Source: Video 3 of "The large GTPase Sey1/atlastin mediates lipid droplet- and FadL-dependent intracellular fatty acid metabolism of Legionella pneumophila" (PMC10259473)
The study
The authors infect the amoeba Dictyostelium discoideum with Legionella pneumophila, which lives inside cells in a Legionella-containing vacuole (LCV), and study the vacuole's relation to host lipid droplets (LDs), the role of the host GTPase Sey1/atlastin, and that of the bacterial effector LegG1.

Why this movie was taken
It is one of four live confocal recordings combining parental (Ax3) or Δsey1 amoebae with wild-type (JR32) or ΔlegG1 bacteria. This one is Δsey1 with JR32. Amoebae were fed 200 µM palmitate overnight. Markers: P4C-GFP (LCV membrane; binds PtdIns(4)P), mCherry-Plin (perilipin, LD coat), LipidTOX Deep Red (neutral lipid in LDs), mCerulean (bacteria). The colour key is not given; green is presumably P4C-GFP, blue the bacteria, and red and orange the two LD labels (which is which is unsure). Single merged view. Scale bar 0.5 µm. Each recording lasts 60 s; the printed clock reads 0 s in the first frame and 56 s in the last. The file may join recordings from different times after infection (the related figure uses 1 and 2 h), so the clock may restart.

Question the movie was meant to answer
How do lipid droplets behave relative to the LCV in amoebae lacking Sey1?

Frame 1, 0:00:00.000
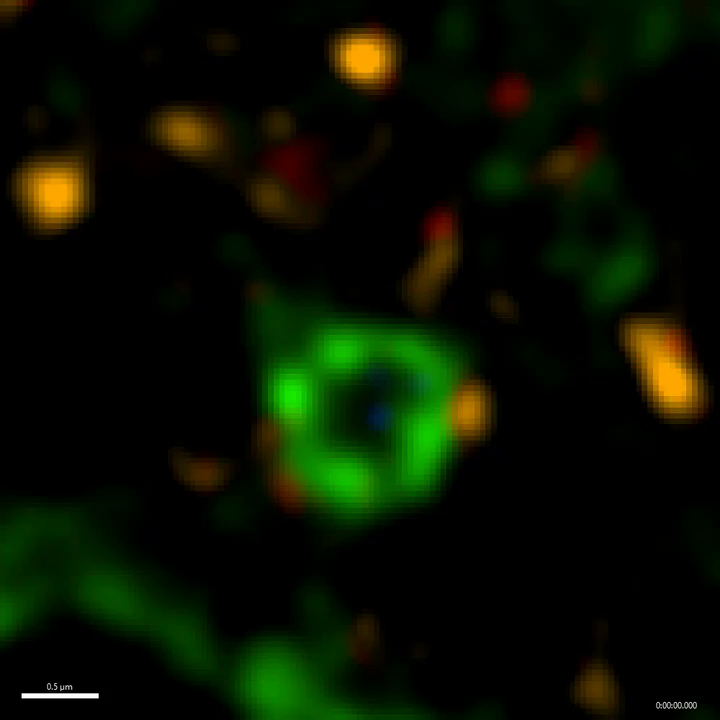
Inside a *Dictyostelium* amoeba lacking Sey1, *Legionella* occupies a vacuole whose membrane carries PtdIns(4)P, the lipid that P4C-GFP binds. The bacterium builds this compartment by injecting effectors that redirect host membrane traffic, and ER becomes closely associated with it. Sey1, the amoeba's atlastin, is a GTPase that fuses ER tubules. Lipid droplets arise from the ER and store neutral lipid under a perilipin coat; the overnight palmitate gave the cell fatty acid to store. They could supply the bacterium with fatty acids if they reach the vacuole, and the recording asks how they behave there without Sey1.

At the start, the LCV is a closed but uneven P4C-GFP ring about 1.3 µm across, so PtdIns(4)P is present without Sey1. Only weak mCerulean shows in its lumen, probably because the plane catches little of the bacterium. One droplet abuts the LCV and weaker LD signal lies along the opposite side, but most droplets are free in the cytoplasm. Proximity at this resolution does not prove membrane contact. The two LD labels often sit side by side, perhaps from uneven coating or droplet movement between channel exposures. The long P4C-GFP band away from the LCV is probably plasma membrane.

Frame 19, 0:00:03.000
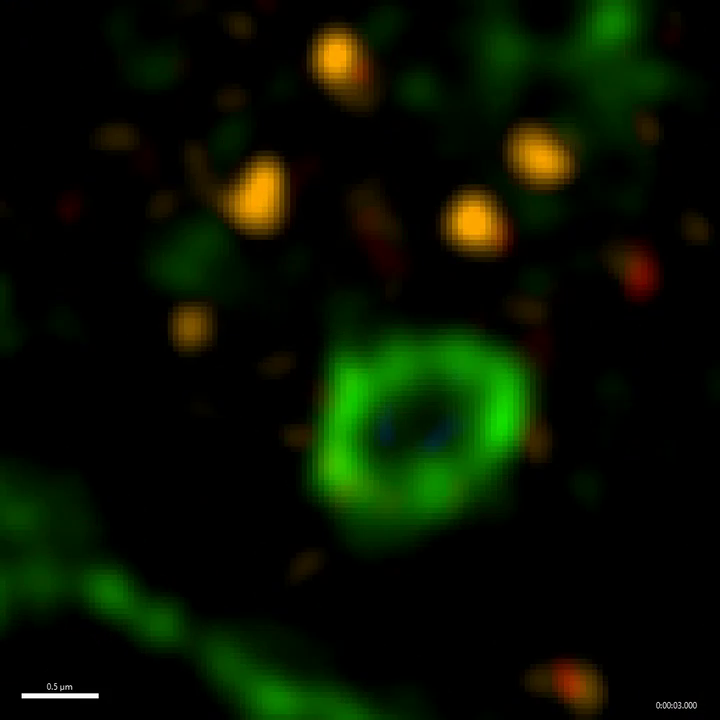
The LCV shifts about 0.4 µm within the amoeba in 3 s, while the nearby P4C-GFP band, probably plasma membrane, moves much less, so this is mainly vacuole movement rather than drift of the whole field. The droplet beside it keeps its place at the rim through the shift, though its signal is weak by 3 s. Moving together favours a physical link, possibly a membrane contact or shared ER, over a chance encounter, but three seconds of common flow could look the same. Its dimming more likely means it is leaving the focal plane than that its lipid is being used up.

LD signal on the opposite flank persists for 2 s, partly overlapping the PtdIns(4)P membrane, then fades. Bright droplets nearby shift or enter the plane within a second without docking, so losing Sey1 has not frozen them. The ring becomes smoother, then more angular, while mCerulean briefly brightens, probably because the plane cuts the vacuole at changing levels.

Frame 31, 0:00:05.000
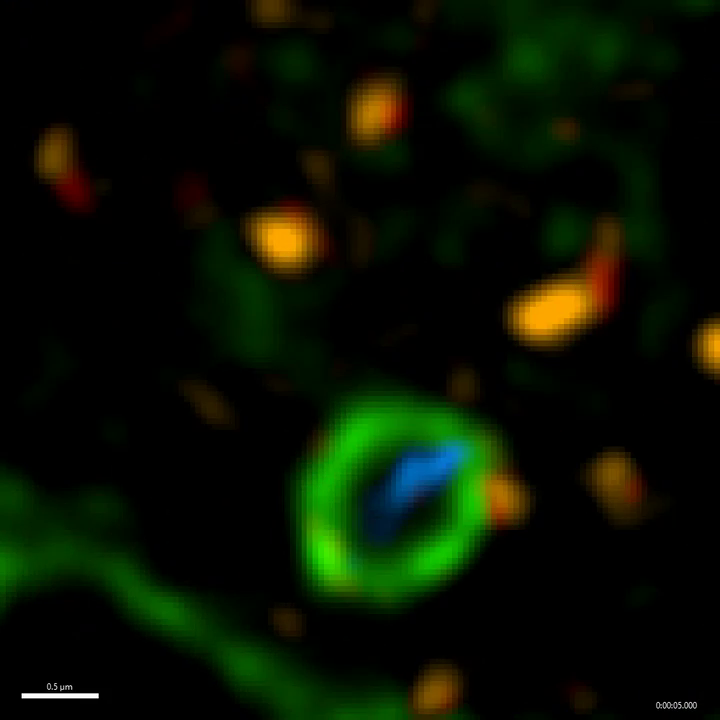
The droplet on the LCV's flank was not consumed: it brightens again at the same rim site by 4 s and is clearer at 5 s, which supports the earlier reading that it had left the focal plane. Meanwhile the LCV moves about another 0.45 µm, toward the presumed plasma membrane, which hardly moves. Several free droplets also travel broadly that way, so cytoplasmic flow probably carries much of this traffic. Yet they shift relative to the vacuole by roughly half a micrometre, whereas the flank droplet barely does, so attachment remains plausible without Sey1, though unproven.

LD signal also returns on the opposite flank, overlapping the PtdIns(4)P membrane. A faint LD signal in the lumen at 4 s is gone at 5 s, too brief to show droplet entry. The bacterium now appears as an elongated mCerulean body within a sharper P4C-GFP ring, probably because the plane cuts nearer its middle.

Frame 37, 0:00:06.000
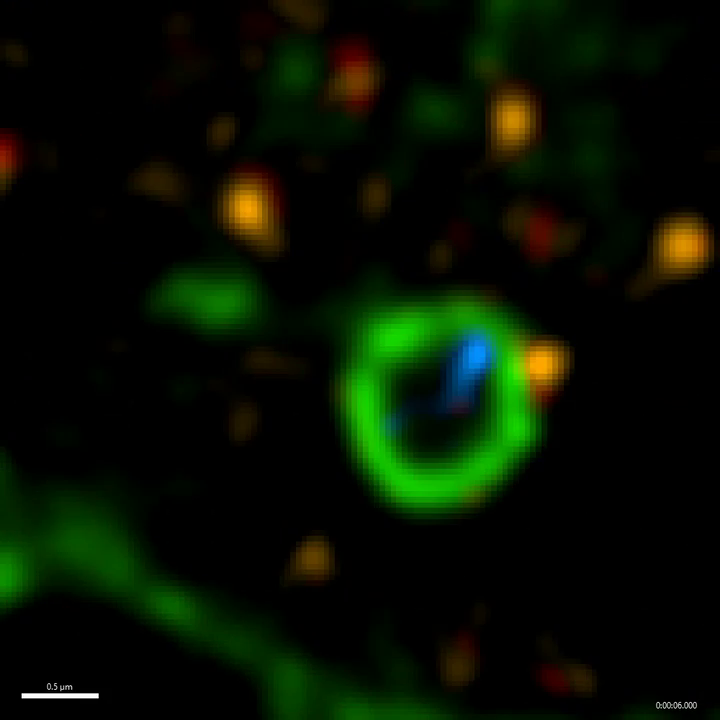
The vacuole reverses course, moving about 0.7 µm away from the presumed plasma membrane in one second, while that membrane stays nearly fixed. Such a reversal fits shifting cytoplasmic flow, though microtubule motors could also contribute. Some small free droplets move broadly the same way, but others cannot be matched reliably between frames.

The flank droplet stays against the PtdIns(4)P membrane through this larger jump and brightens, probably as it comes into focus. The droplet and the bright end of the bacterium both swing about 20° around the vacuole's centre in the same direction, so their spacing is nearly kept. The LCV has probably turned as a unit with the droplet attached, which is stronger evidence for tethering without Sey1 than shared drift, though a tilted section could mimic it.

On the opposite flank, the LD signal largely fades, so that association looks less secure. A PtdIns(4)P-positive patch near the LCV, possibly a host vesicle, becomes brighter and more compact but does not visibly merge.

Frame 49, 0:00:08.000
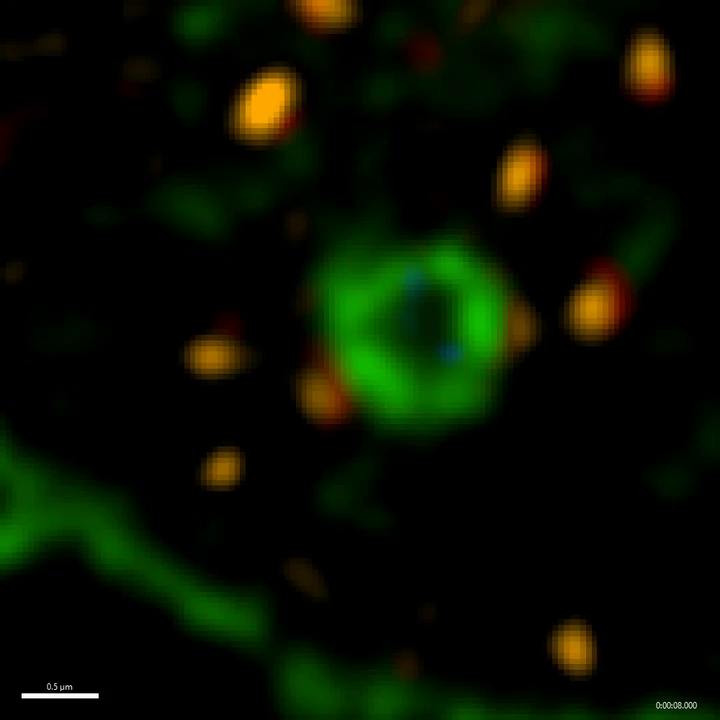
The amoeba's vacuole keeps its lipid droplet partner and regains one on the opposite flank. The original flank droplet stays on the PtdIns(4)P membrane while the LCV travels roughly another half micrometre, so tethering without Sey1 remains plausible; its dimming at 8 s probably reflects defocus. The earlier suggestion that the opposite association was insecure now looks too strong. LD signal reappears there at 7 s and by 8 s is a compact droplet pressed against the rim, though it could be a returning or newly arrived droplet.

A bright free droplet may also be closing on the vacuole, but its identity between frames is uncertain. Neither contact shows lipid entering the lumen.

The ring first looks scalloped, then blurred and smaller, while mCerulean fades to two weak spots. A cut nearer the vacuole's edge explains this better than loss of PtdIns(4)P or bacterial damage, but leaves the proposed rotation untestable here. The nearby PtdIns(4)P patch loses its compact form without visible fusion.

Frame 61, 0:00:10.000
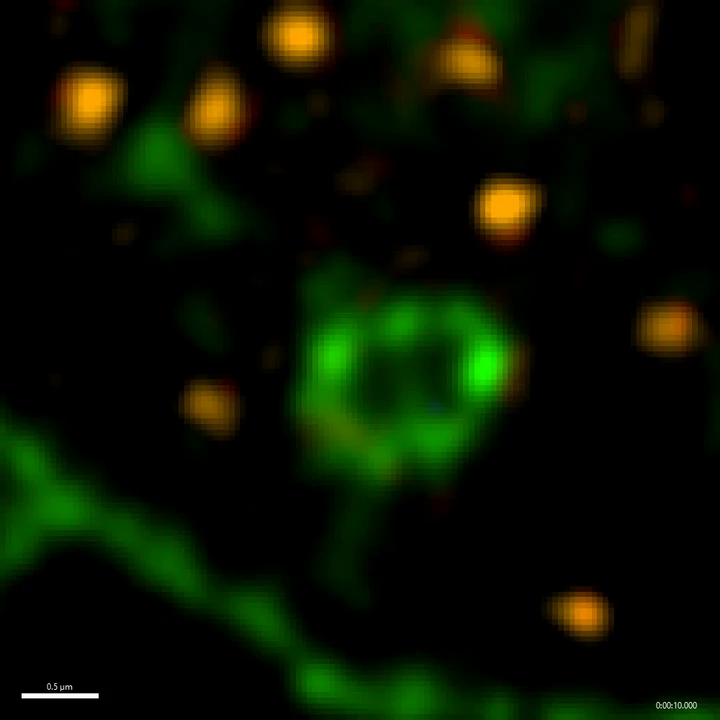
The vacuole drifts only about 0.3 µm toward the presumed plasma membrane, and the droplet on its opposite flank becomes more closely associated with it. The LD signal that was pressed against the outside of the rim at 8 s lies within the line of the rim at 9 s, where P4C-GFP is weak. By 10 s it is a faint streak along a PtdIns(4)P ring that looks closed again. The droplet may be indenting the membrane, or lying above or below a tilted part of it. The brief gap does not demonstrate a breach, and no distinct droplet appears in the lumen.

The original flank droplet almost disappears at 9 s, then returns as a sliver at its usual site, consistent with lasting attachment.

The free droplet suspected of approaching instead moves about half a micrometre farther away. Another keeps nearly constant spacing without touching, showing that shared flow can imitate tethering. Only a trace of mCerulean remains, so the bacterium is probably mostly out of plane.

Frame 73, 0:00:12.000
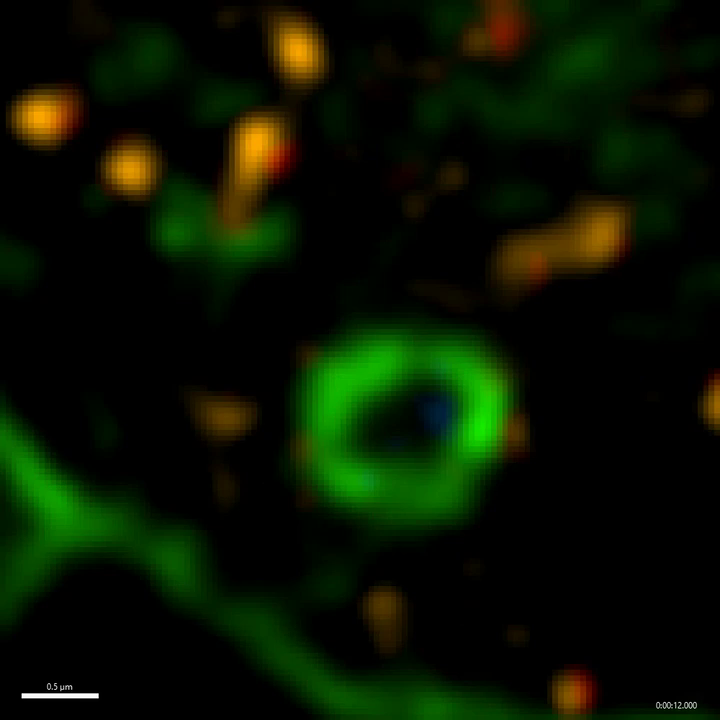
The lipid droplet on the original flank stays with the vacuole while the LCV drifts about 0.3 µm further toward the presumed plasma membrane. It strengthens at 11 s and remains against the PtdIns(4)P membrane at 12 s, shifting only slightly along the rim. This favours a lasting but flexible tether that does not require Sey1, although shared flow still contributes: a free droplet nearer the plasma membrane travels about half a micrometre in broadly the same direction.

On the opposite flank, the streak along the rim fades to a few faint spots, so that association looks weaker or has moved out of plane. LD signal flickers in the lumen at 11 s and is gone at 12 s, again too brief to show uptake.

The P4C-GFP ring is now smooth and closed and mCerulean returns, so the brief gap at 9 s was probably a sectioning effect. Farther away, a bright droplet overlaps the PtdIns(4)P patch at 11 s, and an elongated one touches it at 12 s; motion during scanning could explain the stretched shape.

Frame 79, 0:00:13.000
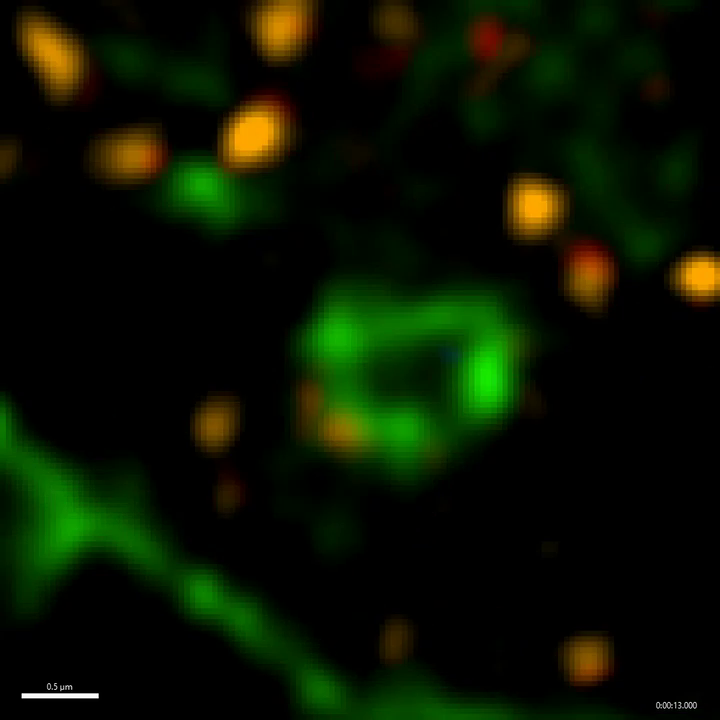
The vacuole reverses again, moving about 0.35 µm away from the presumed plasma membrane, and LD signal strengthens on its opposite flank. A compact droplet now overlaps the PtdIns(4)P membrane there with a fainter neighbour outside it, close to where weak spots lay at 12 s. The apparent weakening of that association was therefore probably partly defocus, though a new arrival is possible. The original flank droplet fades to a trace near its usual site, so its attachment is harder to follow.

Free droplets on the plasma-membrane side disagree with one another: one moves only about 0.1 µm, one about 0.2 µm the same way as the LCV, and one, if matched correctly, about 0.25 µm the opposite way. Uniform flow therefore does not explain the vacuole's step; local flow or motor pulling could. That modestly favours tethering without Sey1.

The ring turns angular and patchy as mCerulean nearly vanishes, probably a shallower cut. The droplet stretched beside the PtdIns(4)P patch is round again, still touching it, consistent with scan distortion. Another elongated LD signal gives way to two separate droplets, more likely neighbours resolved than fission.

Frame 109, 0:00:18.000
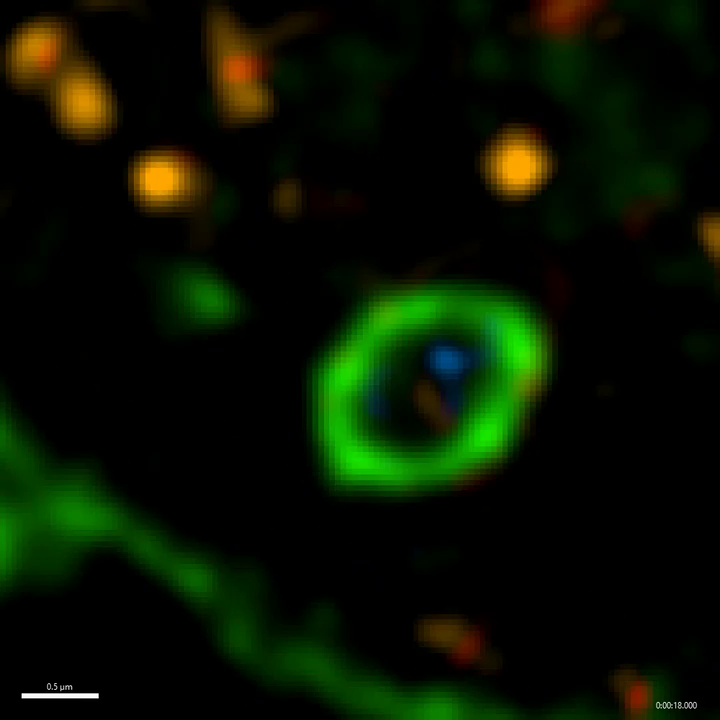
Droplet association with the LCV moves between two sides while the vacuole shuttles by up to about 0.4 µm and ends within roughly 0.1 µm of where it was. At 14 s a bright droplet presses against the side facing the presumed plasma membrane, about 40° along the rim from the contact at 13 s, so it slid or is a new arrival; a smaller LD signal is still there at 15 s. By 16 s only weak signal overlaps the PtdIns(4)P membrane, and it is nearly absent at 17 s. The original flank shows only traces at first, then stronger LD signal along its rim at 17 and 18 s. Repeated return to this site supports tethering without Sey1, although continuous identity cannot be proven.

The ring blurs and shrinks at 14 s, then becomes wide and smooth as mCerulean returns, probably a deeper cut rather than LCV growth. An LD streak beside the bacterium at 18 s could be a droplet above or below the vacuole; it does not establish uptake.

The compact PtdIns(4)P patch now sits away from the droplets it touched, so if it is the same structure, that contact was short-lived.

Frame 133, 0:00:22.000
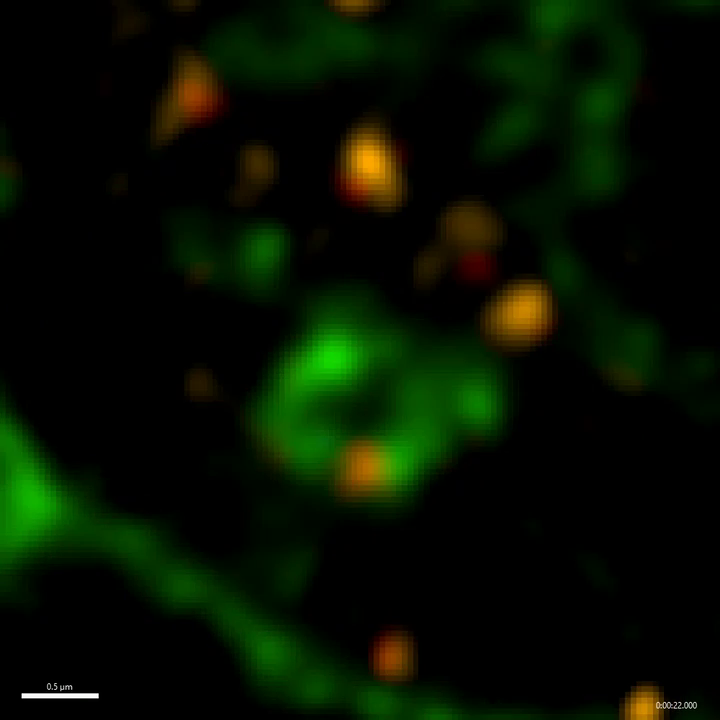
The amoeba's vacuole moves back and forth while LD signal holds to the part of its rim nearest the presumed plasma membrane. Weak signal is there by 20 s and strengthens as the LCV moves about 0.4 µm away from that membrane, then about 0.5 µm obliquely back by 22 s. The droplet makes a similar final step, though from 20 to 22 s it ends about 40° farther round the rim. A loose, sliding tether or rolling of the LCV fits, again without Sey1. Several free droplets move the same way, probably carried by flow; one ends very close to the vacuole without clear contact.

The LD streak beside the bacterium almost vanishes by 19 s without leaving a droplet in the lumen, which favours overlap over uptake. As mCerulean disappears, the ring becomes patchy and its lumen partly fills with P4C-GFP, probably a grazing cut through curved membrane rather than collapse. Branched PtdIns(4)P-positive membranes farther inside the cell, possibly Golgi or endosomes, also come into focus; P4C is known to label vesicles around the Golgi as well as the plasma membrane (PMC6299486).

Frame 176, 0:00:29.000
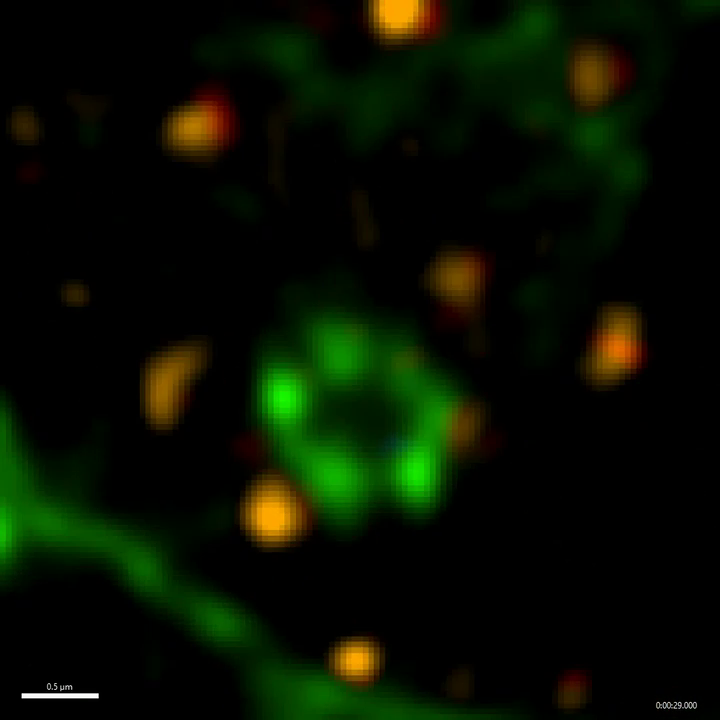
The amoeba's vacuole keeps a droplet close at hand, and the droplet now clearly lies on its cytoplasmic side. The LCV steps back and forth by up to about 0.45 µm but ends near its start. The droplet facing the presumed plasma membrane fades at 23 s, overlaps the rim again at 24 and 25 s, and from 27 to 29 s sits just outside the ring, about 45° farther round than at 22 s, where it holds its place. If it is one droplet, it probably lay above or below sloping LCV membrane before and was not entering the lumen. It may have slid along a loose contact, or a neighbour may have replaced it, so tethering without Sey1 is supported but not settled.

At 26 s the PtdIns(4)P ring breaks into patches with the droplet bright among them, yet the ring is closed again by 27 s and a trace of mCerulean follows, so a grazing cut is likelier than rupture. A smaller droplet abuts the LCV at 29 s, at the same rim site as the original flank droplet of the first seconds. The free droplet that ended close at 22 s apparently did not dock, and the nearby PtdIns(4)P patch fades without visible fusion.

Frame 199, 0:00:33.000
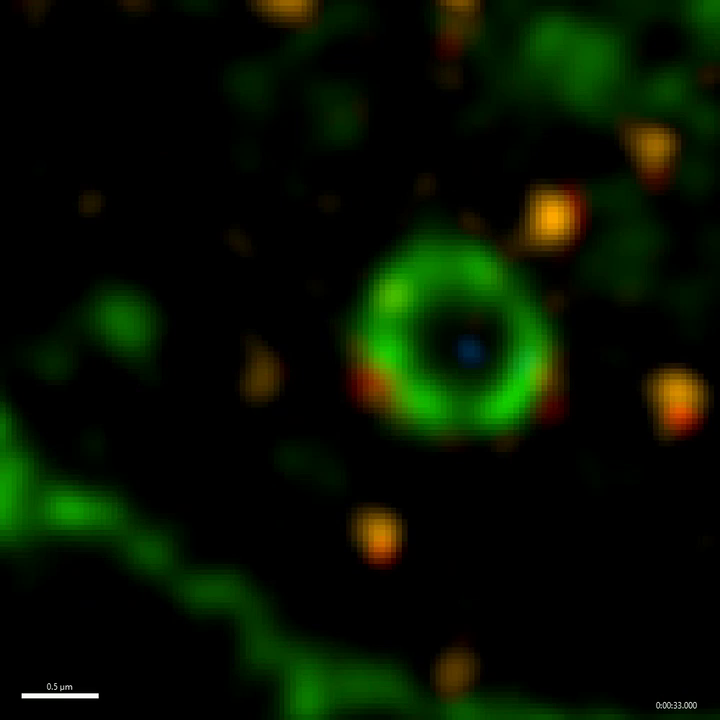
The lipid droplet on the original flank holds its place on the vacuole while the LCV moves. From 30 to 32 s the P4C-GFP ring is smooth and mCerulean brightens, so the plane probably cuts near the middle. There the droplet sits directly against the outer face of the PtdIns(4)P membrane, staying within about 10° of one rim site as the LCV steps back and forth. The bright end of the bacterium lies just inside the same part of the membrane, as it did in the first seconds. This is the clearest support so far for stable contact without Sey1. At 33 s, after a jump of nearly 0.7 µm away from the presumed plasma membrane, only weak LD signal remains there, farther round the rim. A free droplet moves nearly 0.5 µm in broadly the same direction, so flow contributes.

On the side facing the plasma membrane, the round droplet gives way to a streak along the rim dominated by one LD label. It could be a droplet's edge or, more speculatively, perilipin on the LCV. A faint LD signal beside the bacterium at 32 s is gone at 33 s, so uptake is not shown.

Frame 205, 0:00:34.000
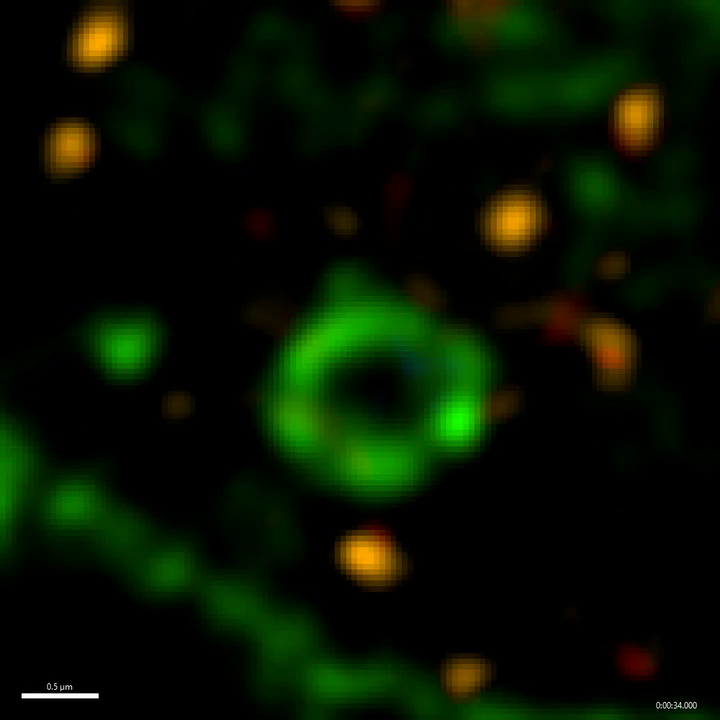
The vacuole swings back about 0.6 µm toward the presumed plasma membrane in one second, almost undoing its last jump, while that membrane and the nearest free droplets move far less. The LCV is therefore probably being pushed or pulled locally, perhaps by motors, rather than riding a uniform flow. The jump also separates companions from bystanders: the bright droplet close to the rim at 33 s is left about 0.4 µm farther from the vacuole's centre, so it was a neighbour, not a tethered droplet.

The flank associations are less clear. Facing the plasma membrane, the strong LD signal dwindles to faint traces overlapping the rim; on the opposite side, a weak droplet lies just outside it, farther round. Defocus, sliding or detachment could explain both, so tethering without Sey1 gains no support here.

A PtdIns(4)P-positive bulge, barely visible at 33 s, keeps its place on the LCV and may be a tubule or attached vesicle. A bright spot on the rim could be folded membrane or a docked vesicle, but fusion is not visible.

